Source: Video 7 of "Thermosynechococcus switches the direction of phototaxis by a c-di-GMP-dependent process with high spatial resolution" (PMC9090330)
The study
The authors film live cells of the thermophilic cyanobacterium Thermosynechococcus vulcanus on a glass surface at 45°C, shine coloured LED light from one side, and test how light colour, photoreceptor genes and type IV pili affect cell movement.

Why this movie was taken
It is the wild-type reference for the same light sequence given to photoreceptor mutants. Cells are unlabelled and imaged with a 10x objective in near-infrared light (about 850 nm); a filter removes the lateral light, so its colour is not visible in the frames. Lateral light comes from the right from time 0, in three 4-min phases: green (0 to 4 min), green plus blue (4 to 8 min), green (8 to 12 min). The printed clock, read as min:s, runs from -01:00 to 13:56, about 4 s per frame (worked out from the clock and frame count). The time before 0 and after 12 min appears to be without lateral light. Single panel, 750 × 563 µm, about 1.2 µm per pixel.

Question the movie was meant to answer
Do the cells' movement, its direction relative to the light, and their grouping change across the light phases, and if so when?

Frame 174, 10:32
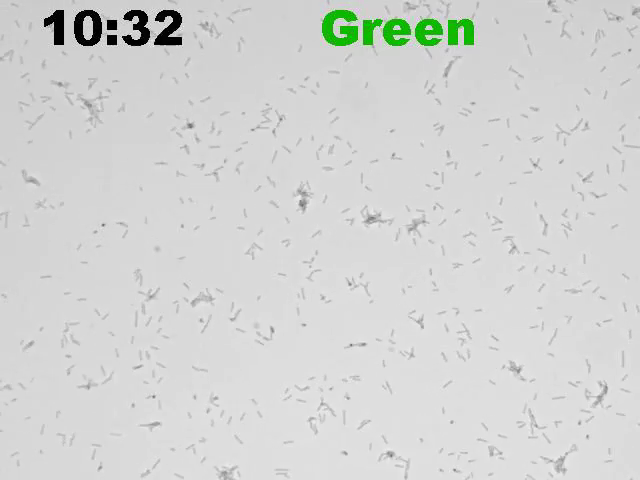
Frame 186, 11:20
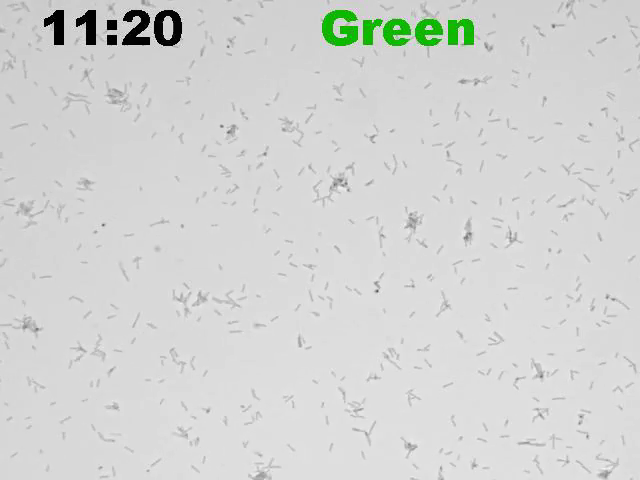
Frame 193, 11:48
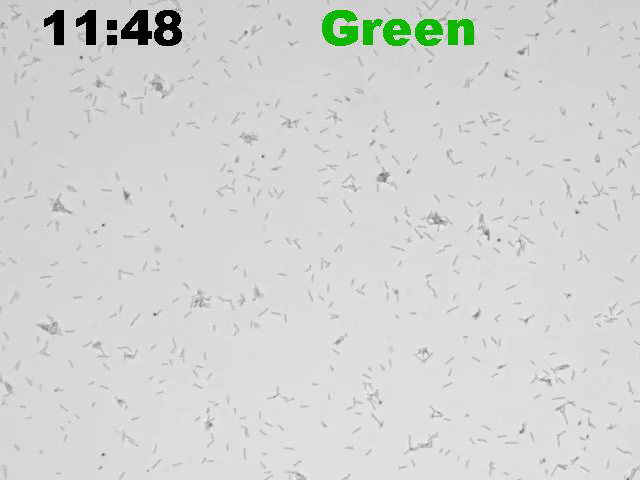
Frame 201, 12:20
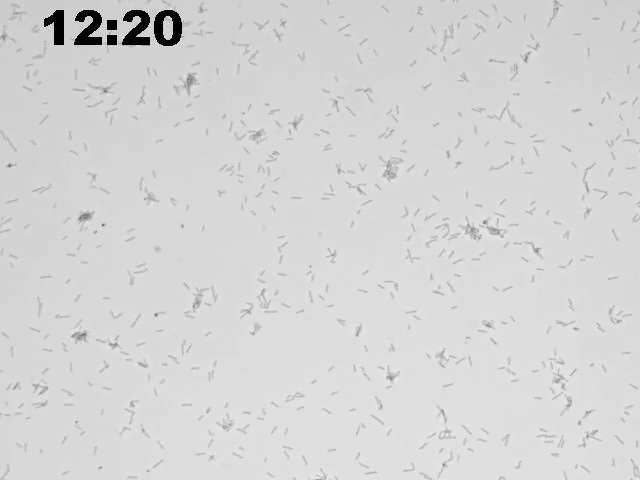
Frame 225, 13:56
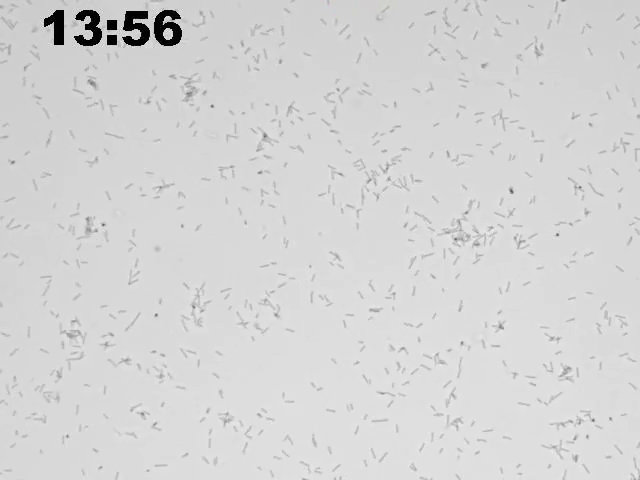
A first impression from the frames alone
A drop in light pauses movement itself, which then partly recovers in the dark. Seen: within about 10 s of light-off the typical step halves and about two thirds of lone rods stop measurably moving. Many keep the same position and angle from 12:12 to 12:36. By 13:56 the immobile share is back to about two fifths, still without direction. The same cells crawled freely in the dark before 00:00. Darkness alone therefore does not forbid movement, so the change in light seems to matter. Inference: a light-down signal, or a brief energy dip after photosynthetic drive is lost, suppresses pilus cycling and the cell then adapts. Loss of steering alone would leave undirected steps intact.

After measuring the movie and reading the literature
Switching off light briefly halts crawling cyanobacteria
When the side light goes out, these crawling cyanobacteria do not just lose their way: in seven of eight light-off events the typical step fell by about 70-80% within 40 seconds, then partly recovered in the dark without direction.

The cause of this effect is untested: no movie opened measures ATP, proton motive force or pili after light-off, and no inhibitor or slow ramp was filmed. What is seen is behaviour.

These thermophilic cyanobacteria crawl with type IV pili. Losing a side light should cost them their heading; the question is whether it also stops the crawling. In the wild-type movie the median step of lone rods fell from 2.68 um per 4 s in the last lit minute to 0.83 um by 16-40 s after light-off. The share stepping under 1 um rose from 24% to 59% and drift toward the light vanished. Steps then lengthened to 1.37 um without direction. Drift and repeated frames do not explain it.

The deep fall (69-83%) and partial recovery occur in 7 of 8 light-off events in six movies: after green, after green plus blue, and in single mutants lacking SesA, SesB or SesC (one movie each). The exception is the second event in V6, where cells were already slow. Removing blue while green stays on gives no arrest in 3 of 3 mutants; wild type slows by 27% within an existing decline.

Several results narrow the first reader's account. 'Stop' is too strong: only 25% of 205 rods kept every step under 1.5 um. Of 84 rods quiet early, 40 resumed and 44 did not. After 3-4 min of dark, steps in V5 and V6 are about half of pre-light and have slipped back from an earlier peak, so full adaptation is not shown. The light history before the first frame is not given, so the comparison with the pre-light minute is weak.

An energy shortfall when photosynthesis stops, partly made good by respiration, is my leading inference, at about 45%. Against it, re-speeding at relight was immediate in V5 but not V6, and light-on itself briefly slowed the sesB and sesC mutants. A light-step signal from another sensor is a close rival.

The source paper plots the effect: tracks in Fig 2F and 3D become vertical at light-off. The text I read treats direction and the delay after light-on, not this arrest. The nearest opened result is Chau 2017: in Synechocystis, green-off lowers speed by 30-40% over 20 min. Slowing is thus known in kind. What I did not find in print is its seconds-scale depth, partial recovery in the dark and persistence without each of the three receptors. A decisive test is 1-s filming through full, partial and ramped dimming, with DCMU or an uncoupler and labelled pili.

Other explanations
(1) A light-step signal with adaptation through another sensor (CikA, PixD, PixJ-like, photosystem II redox): about 35%. For: fast, follows a step; sesB and sesC also slow briefly at light-on. Against: blue-off, also a light-down step, gives no comparable arrest; saturation by green not excluded. 
(2) Loss of steering only: about 2%. Against: steps themselves fall 69-83% in 7 of 8 events. 
(3) Lower steady speed in dark with no transient: about 8%. Against: minimum at 16-40 s then a rise in 7 of 8. For: in V5 and V6 after 3-4 min dark the steps are about half of pre-light (1.58 vs 3.09; 1.50 vs 3.26 um), and V6's second event shows no rise. A lower dark level plus a transient is likely. 
(4) c-di-GMP step through SesA/B/C: about 5%. Present in 3 of 3 single mutants; redundancy not excluded. 
(5) Artefact (focus, timing, splicing, drift): about 2%. V5 and V6 have repeated frames (270 files, 180 unique), removed. 
(6) Pre-light minute not truly dark, or cells recently lit: cannot be excluded, about half of the first reader's argument rests on it. Methods give 850 nm at 1 umol m-2 s-1 but no handling light or dark time before -1:00. Flat pre-light correlation argues only against light removed seconds before.

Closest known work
Nearest opened: PMC5340875 (Chau 2017, Synechocystis; passages): green off for 20 min removes bias and lowers speed about 40% (y) and 30% (x), about 20%/10% after red; speed restored on relighting; earlier white-light work saw speed maintained in dark. Same: speed as well as direction falls on green-off. New here: depth of 69-83% within 16-40 s, partial recovery in the dark within 2 min (7 of 8 events), persistence in three single receptor mutants, in Thermosynechococcus. 
PMC13383048 (photophobotaxis 2025; passages): single-celled species accumulate in light, DCMU blocks it; Phormidium can reverse at light-to-dark and moves faster in dark. Differs: population assay over days for unicells. 
PMC9090330 (source, opened): plots it, see above. PMC12288463 (review passages): ATP-driven pili; photosynthetic input suggested. PMC4758948 (passages) and PMC8609350 (passages): no light-off arrest found. PMC3691265 (abstract only): gonococcal pilus speed follows PMF. Search for a transient ATP dip in dark: no direct paper opened.

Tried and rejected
V5/V6 first plotted as a comb of zeros: repeated frames, removed in a check. Mean displacement alone rejected because it mixes steering with motility. One-frame blip in sesA at 8:00 is one interval, not an arrest. 'Immediate re-speeding at relight' narrowed: holds in V5, not V6. 'Repeats in 8 of 8' narrowed to 7 of 8. One batch run returned nothing and was redone in pieces. Pilus-less control (V11) not opened (movie limit reached); static objects in V7 used as noise floor.

